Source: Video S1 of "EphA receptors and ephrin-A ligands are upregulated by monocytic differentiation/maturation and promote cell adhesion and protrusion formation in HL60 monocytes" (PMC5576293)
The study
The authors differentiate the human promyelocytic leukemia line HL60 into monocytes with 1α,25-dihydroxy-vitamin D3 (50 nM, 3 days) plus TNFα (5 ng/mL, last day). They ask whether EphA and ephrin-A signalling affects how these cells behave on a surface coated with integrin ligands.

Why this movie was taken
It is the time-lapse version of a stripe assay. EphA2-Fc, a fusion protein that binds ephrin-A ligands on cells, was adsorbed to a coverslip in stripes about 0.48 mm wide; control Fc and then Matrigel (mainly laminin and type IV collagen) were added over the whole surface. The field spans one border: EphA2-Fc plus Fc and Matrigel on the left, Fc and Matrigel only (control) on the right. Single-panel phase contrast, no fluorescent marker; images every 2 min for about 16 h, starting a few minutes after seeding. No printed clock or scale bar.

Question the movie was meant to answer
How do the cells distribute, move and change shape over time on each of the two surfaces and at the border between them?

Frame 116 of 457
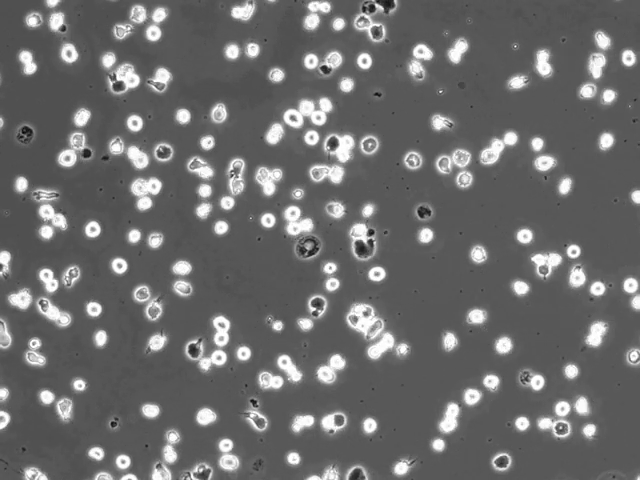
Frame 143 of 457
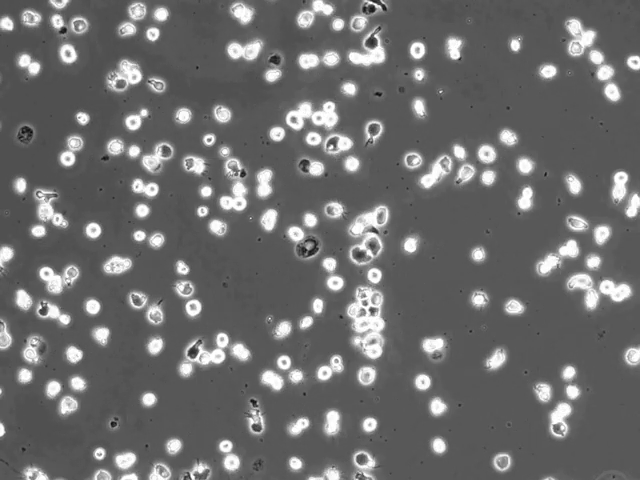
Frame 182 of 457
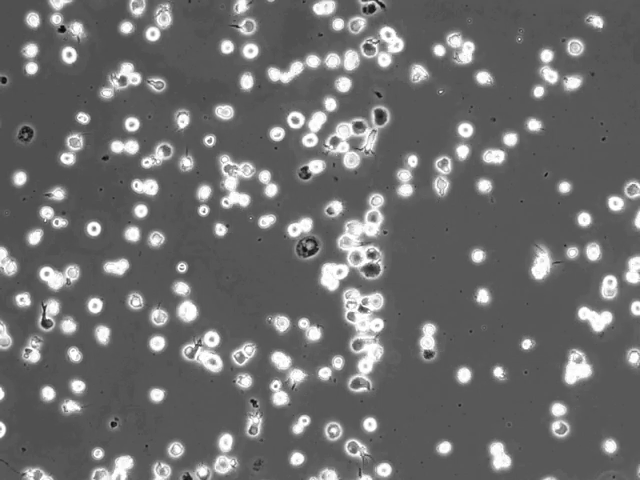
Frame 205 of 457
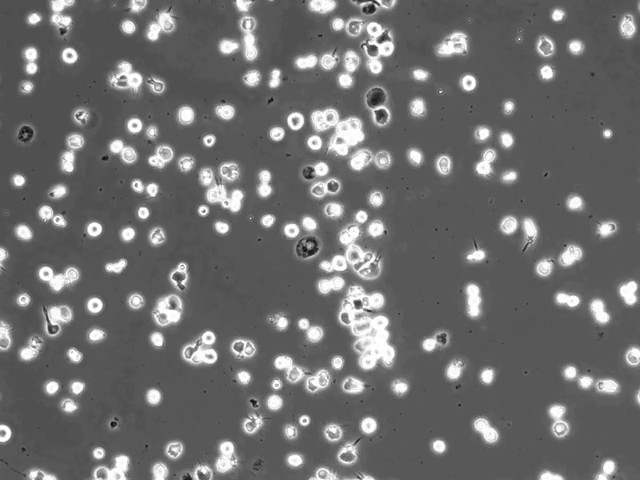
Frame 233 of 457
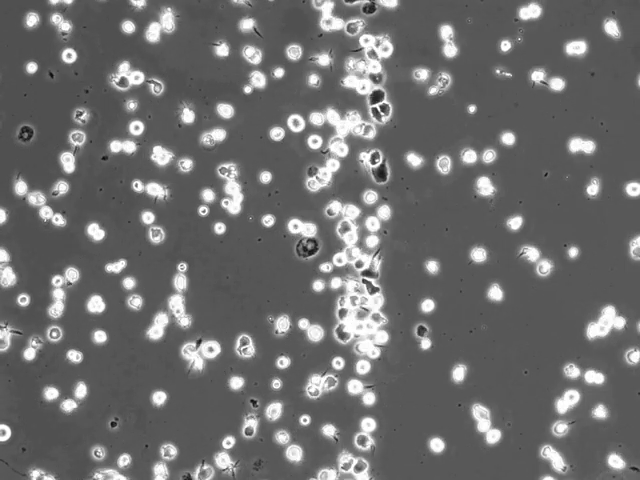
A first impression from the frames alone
Monocytes collect in a dense column with a straight outer face along the EphA2-Fc edge, not evenly over the stripe. Scattered border cells become a broken column by frame 143, nearly continuous by about frame 233, and it persists to frame 457. Earlier tracking followed about 50 control cells in and at most two doubtful exits. The background predicts a difference between the surfaces, not a one-sided pile-up at the border. Inference: cells brought from the control side, by crawling plus a slow current, stop where they first bind EphA2-Fc. Excess protein at the stripe edge, or chemotaxis toward the crowd, could also do this.

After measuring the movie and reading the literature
Drifting monocytes pile up at one stripe edge
In one movie, monocytes carried slowly sideways over a weakly sticky surface gathered into a dense wall where they first met a stripe coated with EphA2, and in the one sister movie, where both the coating and the drift direction were different, no such wall formed.

A wall of monocytes forms along the EphA2-Fc border in one of the two movies. Coverage of the border band rises from 0.28 to 0.79 from frame 120 on, while the rest of the stripe barely changes. Gaps along the border close by frame 335, and the rise survives every threshold tried.

The cause could not be tested directly: there are no tracer beads, no reversed flow, no Fc-only movie and no view of the stripe's other edge. What can be seen favours drift-fed capture. After about frame 76, control cells move toward the stripe at roughly 1 px per frame. This drift does not strengthen near the border, turns from up to down the image, and is shared by loose cells over the stripe. Moving medium or a tilted dish would act so; attraction to the border would be expected to look different. On entry, the 27 of 50 entrants that could be followed slowed from about 8 to 4 px per frame and mostly stayed within about two cell widths of the edge.

Entries exceed exits at every linking distance, and under time-reversed linking, but the count runs from 28 to 85 for usable settings, and about 4 of 12 checked by eye were jitter inside the column. Comparison with simulation, 92 arrivals with drift and 21 without, is therefore only rough.

Several results do not help. Growth did not follow drift strength over time (rho 0.30; after frame 77, 0.01). Row-by-row supply did not predict growth. Some cells run on across the stripe, so capture is incomplete. Saturation may hide the first two, but they remain unexplained.

In the sister movie, on ephrin-A1-Fc, drift runs mainly away from the imaged border, more cells leave than enter, and no wall forms. Coating and drift differ together, so this fits drift but does not prove it; stronger holding by EphA2-Fc is the open alternative.

The paper already reports that cells entering the test surface abruptly stop, spread and stay and proposes signalling-driven arrest. It describes neither column nor drift, and says densities were largely unchanged after minutes, which is not so here. Its fixed EphA2-Fc stripes look filled across. The nearest other paper, on liver macrophages with the same method, reports sharp boundaries and a cell-free zone beside the stripe with the same arrest explanation.

So arrest on contact is known; what is left is a one-sided, probably drift-shaped instance in one dish. Its main use is a warning that time-lapse stripe assays may pile cells on an upstream edge.

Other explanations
1. Random motion plus capture, no drift: 0.08 as main supply. Simulation gives 21 entries in S1 and 14 in S2. The lowest usable S1 count (28 in, 4 out, 14 px linking) is not far above 21, but the in/out asymmetry at control lines (78/8 at x=450; reversed in S2, 16/31) speaks for drift. 2. Directed migration toward the border or crowd: 0.05. No graded increase of drift toward the border and a turning y part; long-range attraction equal at all distances is not formally excluded. 3. Protein ridge at the mask edge: 0.1 as a main cause or contributor. Frames 1-10 show no border excess (0.28 v 0.29), S2 has none, Fig. 8b shows no rims by eye; but no labelled protein exists and early cells might bind equally. 4. Sticking to already held cells: about 0.3 as a contributor. Newcomers join spread cells at frames 104-140; gain did not rise with occupancy (rho -0.19, -0.26, -0.11, -0.57; saturation confounds). 5. Stronger hold by EphA2-Fc than ephrin-A1-Fc, not drift, explaining S1 v S2: 0.15, not separable here. 6. Imaging artefact: below 0.02.

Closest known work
PMC5576293 (source, opened): same movie, arrest on crossing reported; column and drift are not. PMC9775184 (opened), nearest other paper: liver macrophages on ephrin-A1-, EphA2-, ephrin-B1- and EphB4-Fc stripes over ICAM-1 show sharp boundaries and a blank cell-free zone on the control side, explained by cells moving on the integrin ligand and being held once they meet Eph/ephrin. Same: stripe method and capture logic. Different: cell, integrin ligand, fixed endpoint, depletion rather than a dense column, no drift. Left as new: only the dense one-sided column and its link to drift. PMC10651737 and PMC6527389 (abstracts only, not opened): leukocyte migration along or against flow on ICAM/VCAM, no edge column.

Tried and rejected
Halo or threshold effect (rejected); duplicated frames (none). Drift strength against column growth in time: no relation. Supply by row and prior occupancy against growth by row: no positive relation. Exact entry count: rejected as unstable (28-85 for 14-24 px linking; 10 px cannot follow these fast cells), with about 4 of 12 sampled crossings spurious. Cell-free zone beside the border as in PMC9775184: a weak dip, S2 0.04-0.06 at x 380-400 against mostly 0.07-0.15 beyond; S1 0.09-0.12 at x 400-420 against mostly 0.13-0.17 next to it; too slight to claim. S2 pile-up at its own upstream edge: coverage at x 20-60 rose about 0.26 to 0.42, but that edge is out of view. S2 area gain (51 cell-equivalents) is not matched by detections (239 to 232), so area gains carry a large error, including the 58 quoted for S1.

